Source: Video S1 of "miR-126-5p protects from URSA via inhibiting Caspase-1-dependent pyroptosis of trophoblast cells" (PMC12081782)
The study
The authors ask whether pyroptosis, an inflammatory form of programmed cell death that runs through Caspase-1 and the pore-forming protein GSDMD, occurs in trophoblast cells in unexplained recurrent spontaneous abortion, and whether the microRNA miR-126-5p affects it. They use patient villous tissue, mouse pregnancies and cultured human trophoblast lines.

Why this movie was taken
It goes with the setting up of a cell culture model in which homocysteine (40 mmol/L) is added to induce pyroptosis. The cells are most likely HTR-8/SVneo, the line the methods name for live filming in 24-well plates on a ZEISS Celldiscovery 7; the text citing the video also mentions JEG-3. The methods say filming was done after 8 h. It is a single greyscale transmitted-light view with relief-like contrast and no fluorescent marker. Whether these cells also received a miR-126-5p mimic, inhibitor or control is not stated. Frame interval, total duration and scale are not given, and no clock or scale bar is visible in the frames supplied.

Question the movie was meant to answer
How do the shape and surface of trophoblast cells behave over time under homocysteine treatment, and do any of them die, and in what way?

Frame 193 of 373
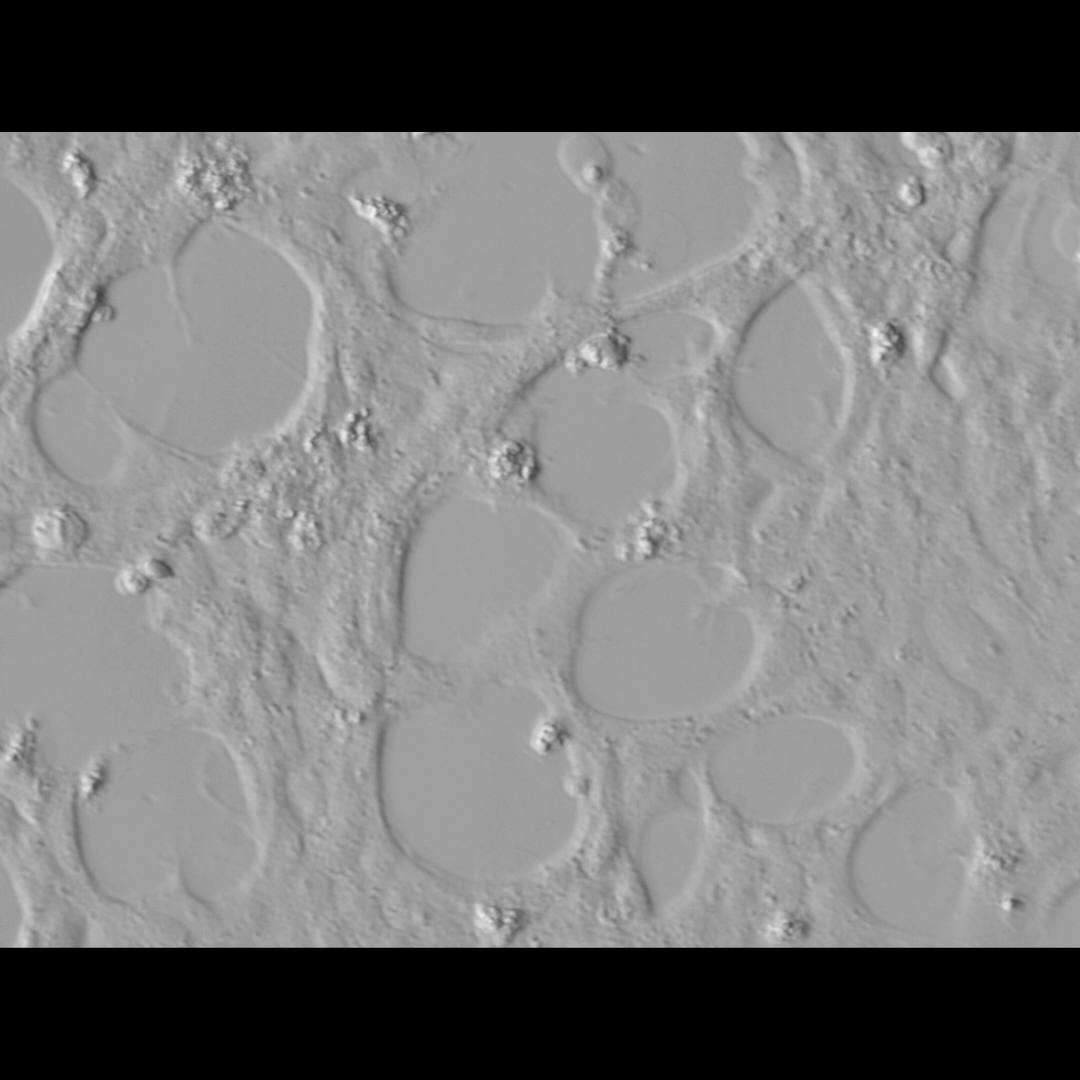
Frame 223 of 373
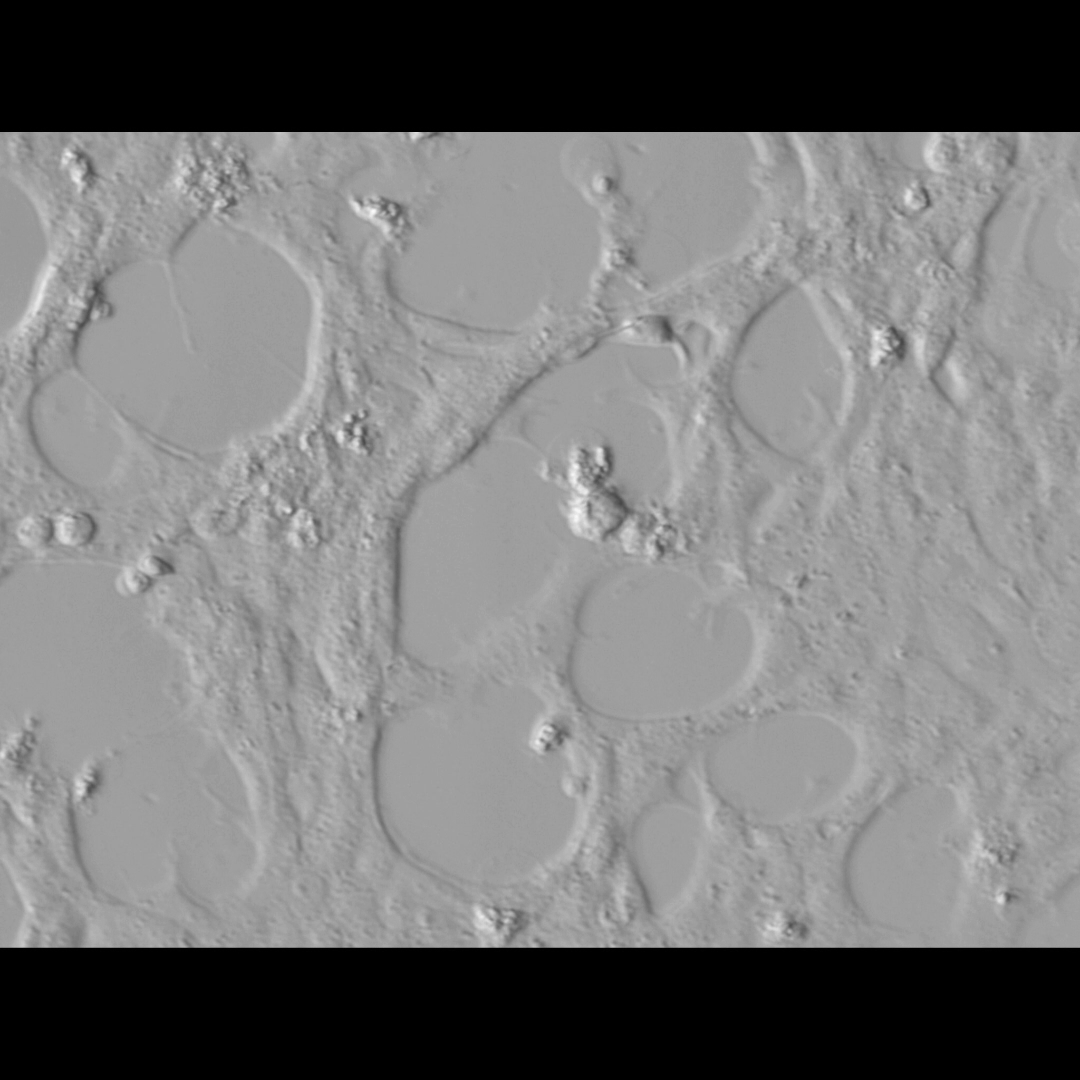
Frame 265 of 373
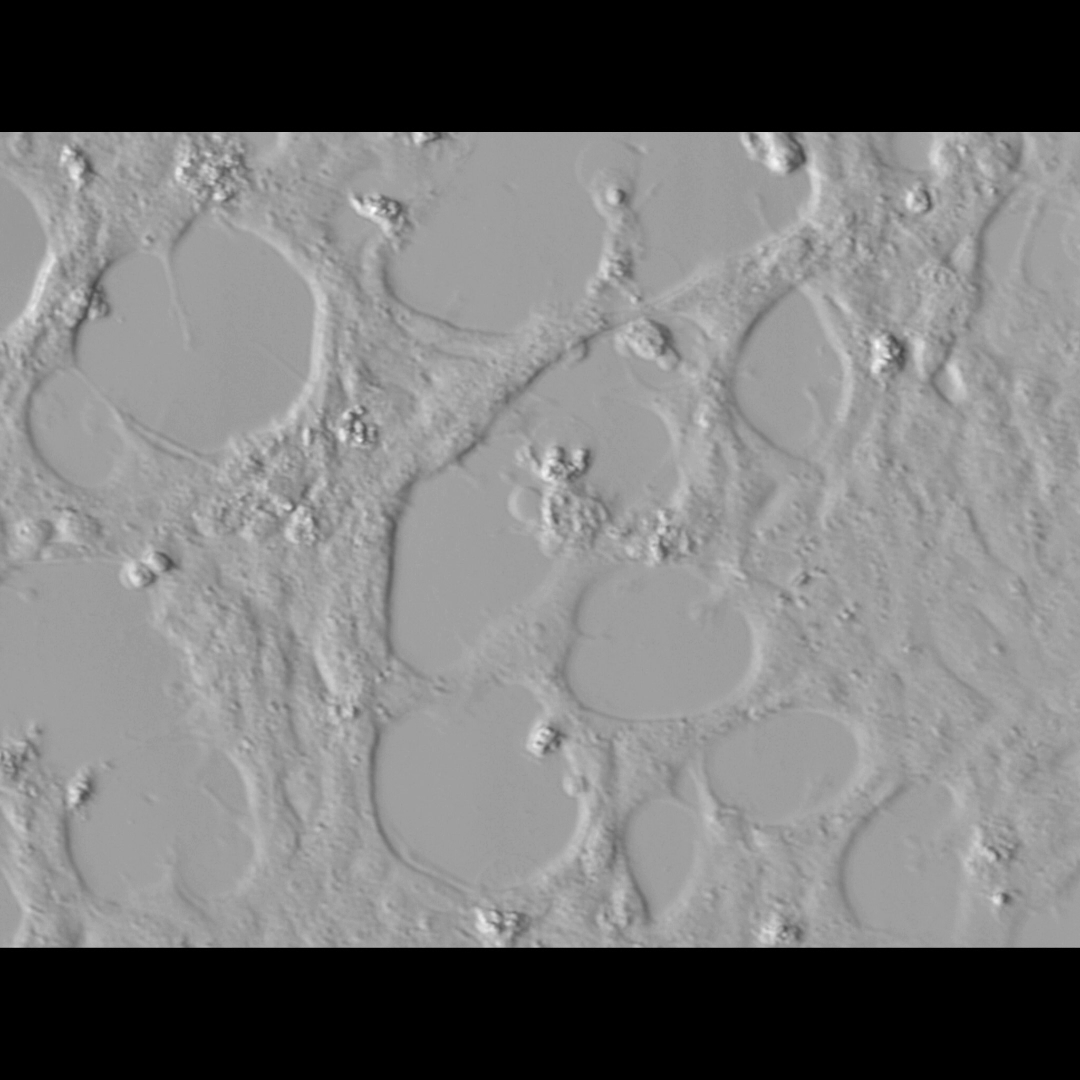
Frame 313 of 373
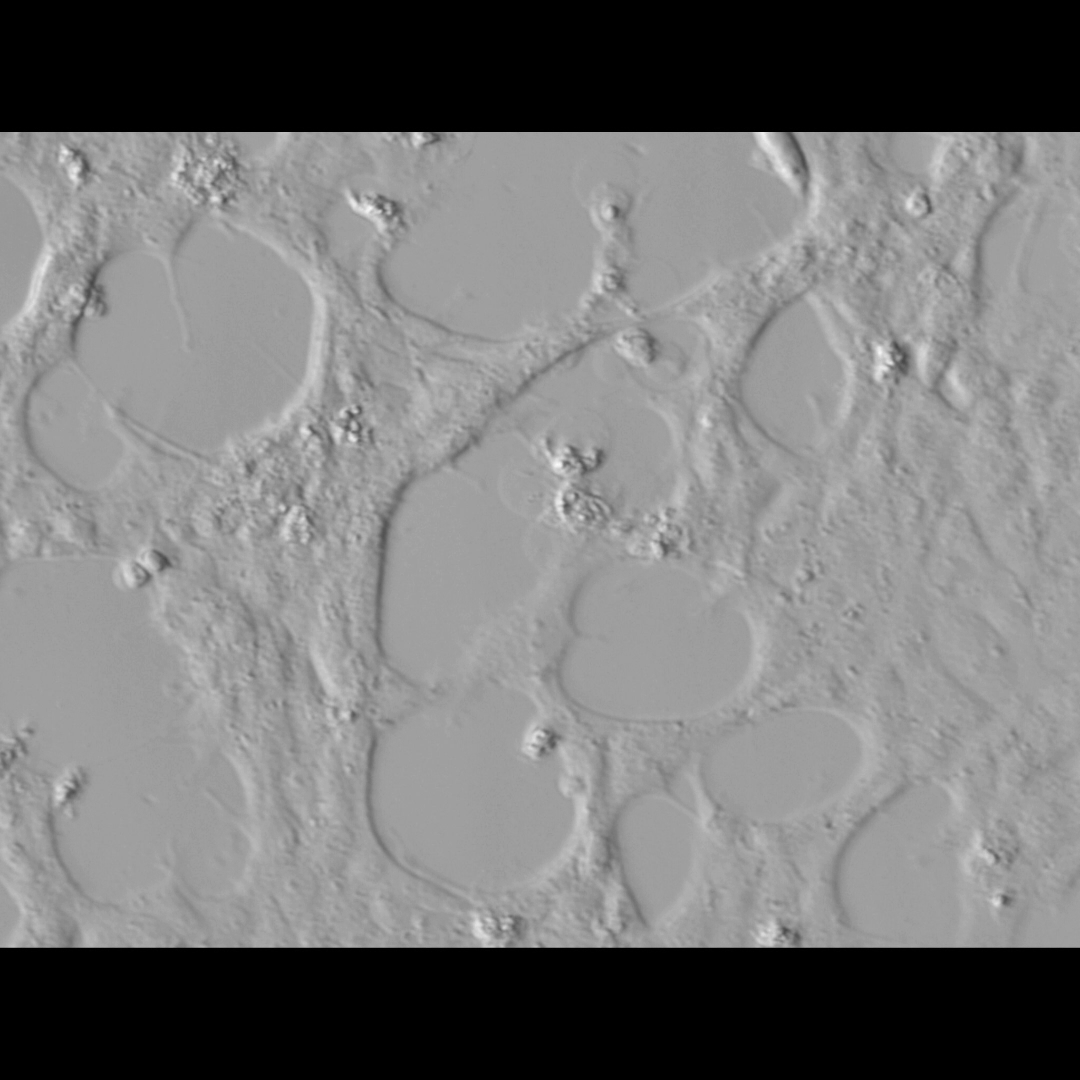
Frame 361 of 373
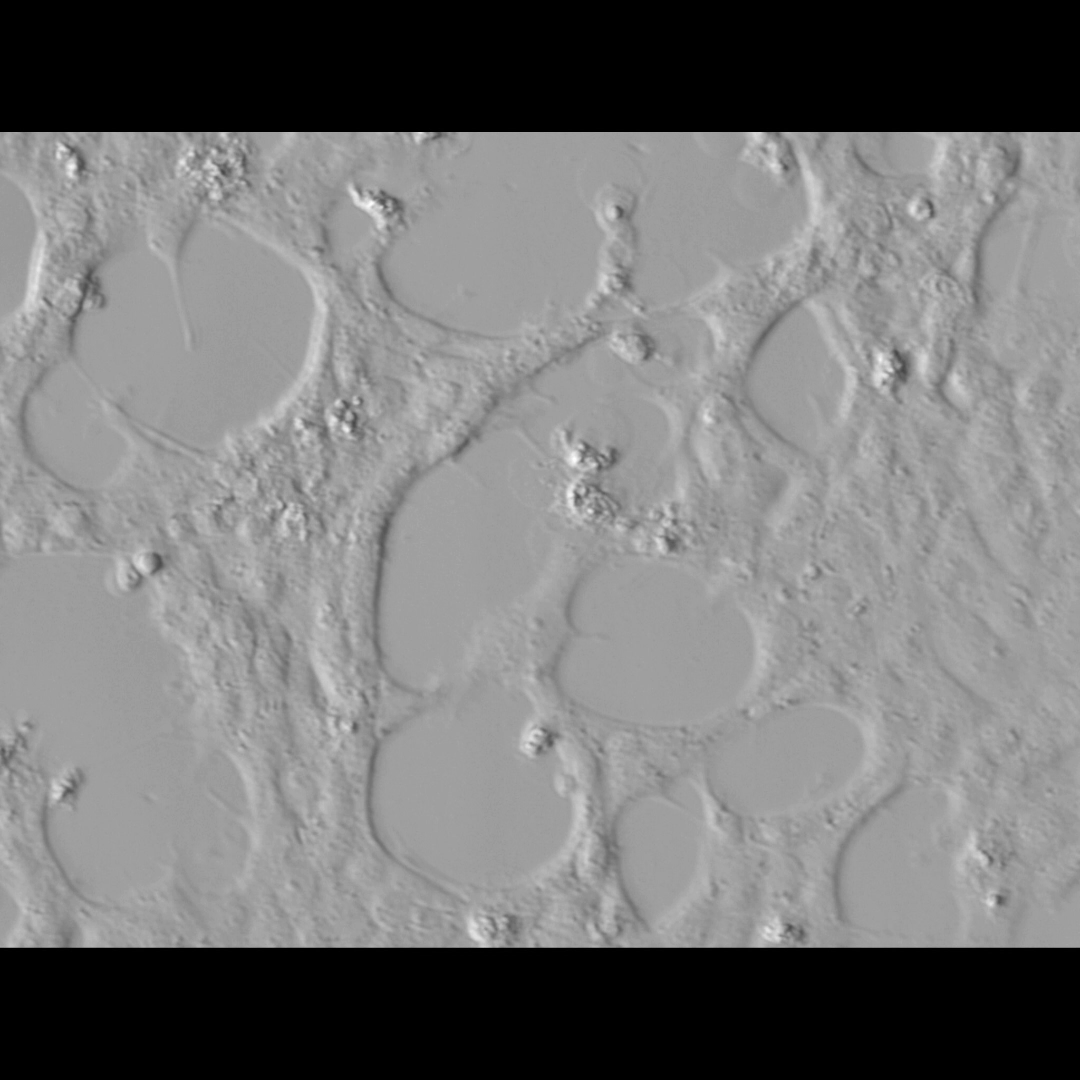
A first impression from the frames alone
A cell collapses, re-spreads into a smooth spindle, then collapses again and balloons. Seen: a spread cell becomes a lumpy, blebbing body by 181. It loses its blebs and becomes a smooth spindle with a process by 223, and stays so to about 256. It rounds again by 265 and forms balloons from about 271 to 277. Inference: the first collapse was a survivable episode, followed by a second, lethal one. Known from other work: membrane repair can remove GSDMD pores, so a sublytic injury and recovery cycle is possible. Ordinary detachment and re-adhesion followed by an unrelated death is equally open. A two-hit course would matter for any endpoint assay that counts contracted cells as dead.

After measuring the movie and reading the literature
Dying cells bleb, go smooth, then balloon
A placental cell that seemed to recover from a first collapse before dying was probably passing through a quiet stage of one continuous death, because a second dying cell in the same film clearly went through the same order of bubbling, smoothing and ballooning and a third partly did.

What cannot be tested comes first: there is no dye, calcium or caspase signal, no untreated movie and no known frame interval. Cause and mechanism stay open. What can be tested is whether the sequence is real and whether it is peculiar to one cell.

It is real. The file holds 63 real time points, each shown six times. The target trophoblast is spread at T28, is a heavily blebbing body at T30-35, loses its blebs by T37 and stays a smooth spindle with thin processes until T42. At T43 it shortens; at T44 it turns coarse and balloons. Change in its window goes from about 3 to 27.6, back to 4.1, then to 17.8, while blank and monolayer windows stay flat. The spindle is not a return to the flat state, so 're-spreads' overstates it.

It is not peculiar to this cell. Four cells balloon in view. Two show the full order: the target, and a top-right cell that blebs at T42-46, is a smooth tapered body at about T48-53 and balloons from T54, with activity 22.4, 3.6, 16.9. A third, lower-centre cell shows it partly: smooth only at T42-43, with a weak activity dip (25.7, 13.5, 22.9) and old debris beside it. The fourth enters from outside the frame and shows no smooth spindle. A field-wide scan picked 27 active sites; among the 16 strongest, pictured, no blebbing cell flattened again. Against my reading, the texture measure does not follow the stages in the top-right cell, staging was by eye, and 11 weaker sites were not pictured.

A repaired first injury followed by an unlucky second should not recur in this order; a staged death should. I put staged death at about 75%. Repair that always fails under continued treatment would look the same, so it is not excluded.

The nearest paper I opened describes apoptotic blebbing followed by a quiet, shrunken stage (PMC2363987). Others describe a microtubule network that holds the membrane until secondary necrosis and blebbing that ends in gasdermin-E ballooning. What remains new is only the order in these trophoblasts.

The source paper cites the movie as its pyroptosis model; its one figure of this experiment, Fig. 4I, shows stills with arrows on bubbled cells, and Fig. 8 is a scheme. It does not describe the order, and a text search found no caspase-3 or LDH measurement. The modest practical point is that, in 2 cells here, a smooth spindle went on to die. An impermeant dye during the smooth stage, with caspase-1 and caspase-3 inhibitors, would decide.

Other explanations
1. Sublytic injury, membrane repair, then a second lethal injury (first reader), about 12%. For: smooth outline and processes return; GSDMD pores can be removed (PMC12501301, abstract). Against: full order also in 1 other cell and partly in a third, 0 survivors among the sites pictured. No leak signal was recorded, so repair is neither shown nor excluded. Repeated failure of repair under continued treatment could give the same order.
2. Partial recovery from apoptosis or stress blebbing that fails, about 8%. For: SH-SY5Y cells recover from strong blebbing after ethanol is washed out (PMC10329692). Against: no removal of homocysteine is documented; no flat re-spreading seen.
3. Ordinary detachment and re-adhesion, then unrelated death, about 4%. Against: must recur by chance in the other cells.
4. Mitotic rounding, under 1%. Two cells in this movie round and divide without the bleb burst; the target never divides.
5. Artefact or identity swap, under 1%. Each real image is held 6 times, but the same body is followed through T29-T51, and blank and monolayer windows are flat.

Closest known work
NEAREST OPENED: PMC2363987 (passages): apoptosis of medulloblastoma cells, extensive blebbing then a late stage that has ceased blebbing, drastically shrunken, detached or fragmented. Same: blebbing then quiet stage. Differs: kinase overexpression, stills rather than a followed cell in the passages read, no final ballooning there.
PMC5216131 (opened, passages): time-lapse of macrophages that begin with apoptotic blebbing and end in DFNA5/GSDME ballooning. Same start and end; no smooth spindle mentioned in the passages read.
PMC5713361 (opened, passages; review): apoptotic microtubule network keeps shape and membrane until secondary necrosis. Mixed match: the irregular form with protrusions is said not to bleb.
What is left as new: only that the order is seen in this homocysteine-treated trophoblast movie (2 cells fully, 1 partly), and that the smooth stage can be a spindle with processes.
Others: PMC12697764 (opened, passages): HeLa shrinkage and blebbing, secondary necrosis that need not use GSDME. PMC10329692 (opened, passages): true recovery from blebbing after stress removal. PMC12501301 (opened, useful content from abstract): reversible GSDMD pores. PMC4581215 and PMC6899331 (abstracts only): homocysteine induces apoptosis in endothelial cells. PMC13411910 (abstract only): caspase-3/GSDME pyroptosis in JEG-3.

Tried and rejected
Largest-patch area from local contrast: unstable, so no area or spreading number is claimed. Fine-texture trace: follows the stages in the target, does not in the top-right cell (edge shadow), only a dip from 9.7-10.4 to 7.9 in the lower-centre cell. Whole-field phase correlation for drift: erratic horizontal values, script then stopped on an index error; flat blank and monolayer windows used instead. Far-left rounding cell T24-T47 and cell near x 180, y 537: both divide, set aside as mitosis. Search for survivors: 27 sites above threshold, 16 strongest pictured, none a blebbing cell that flattened; 11 weaker sites not pictured, several beside already counted cells. Cells that died before the first frame are clumps whose earlier stages cannot be seen.

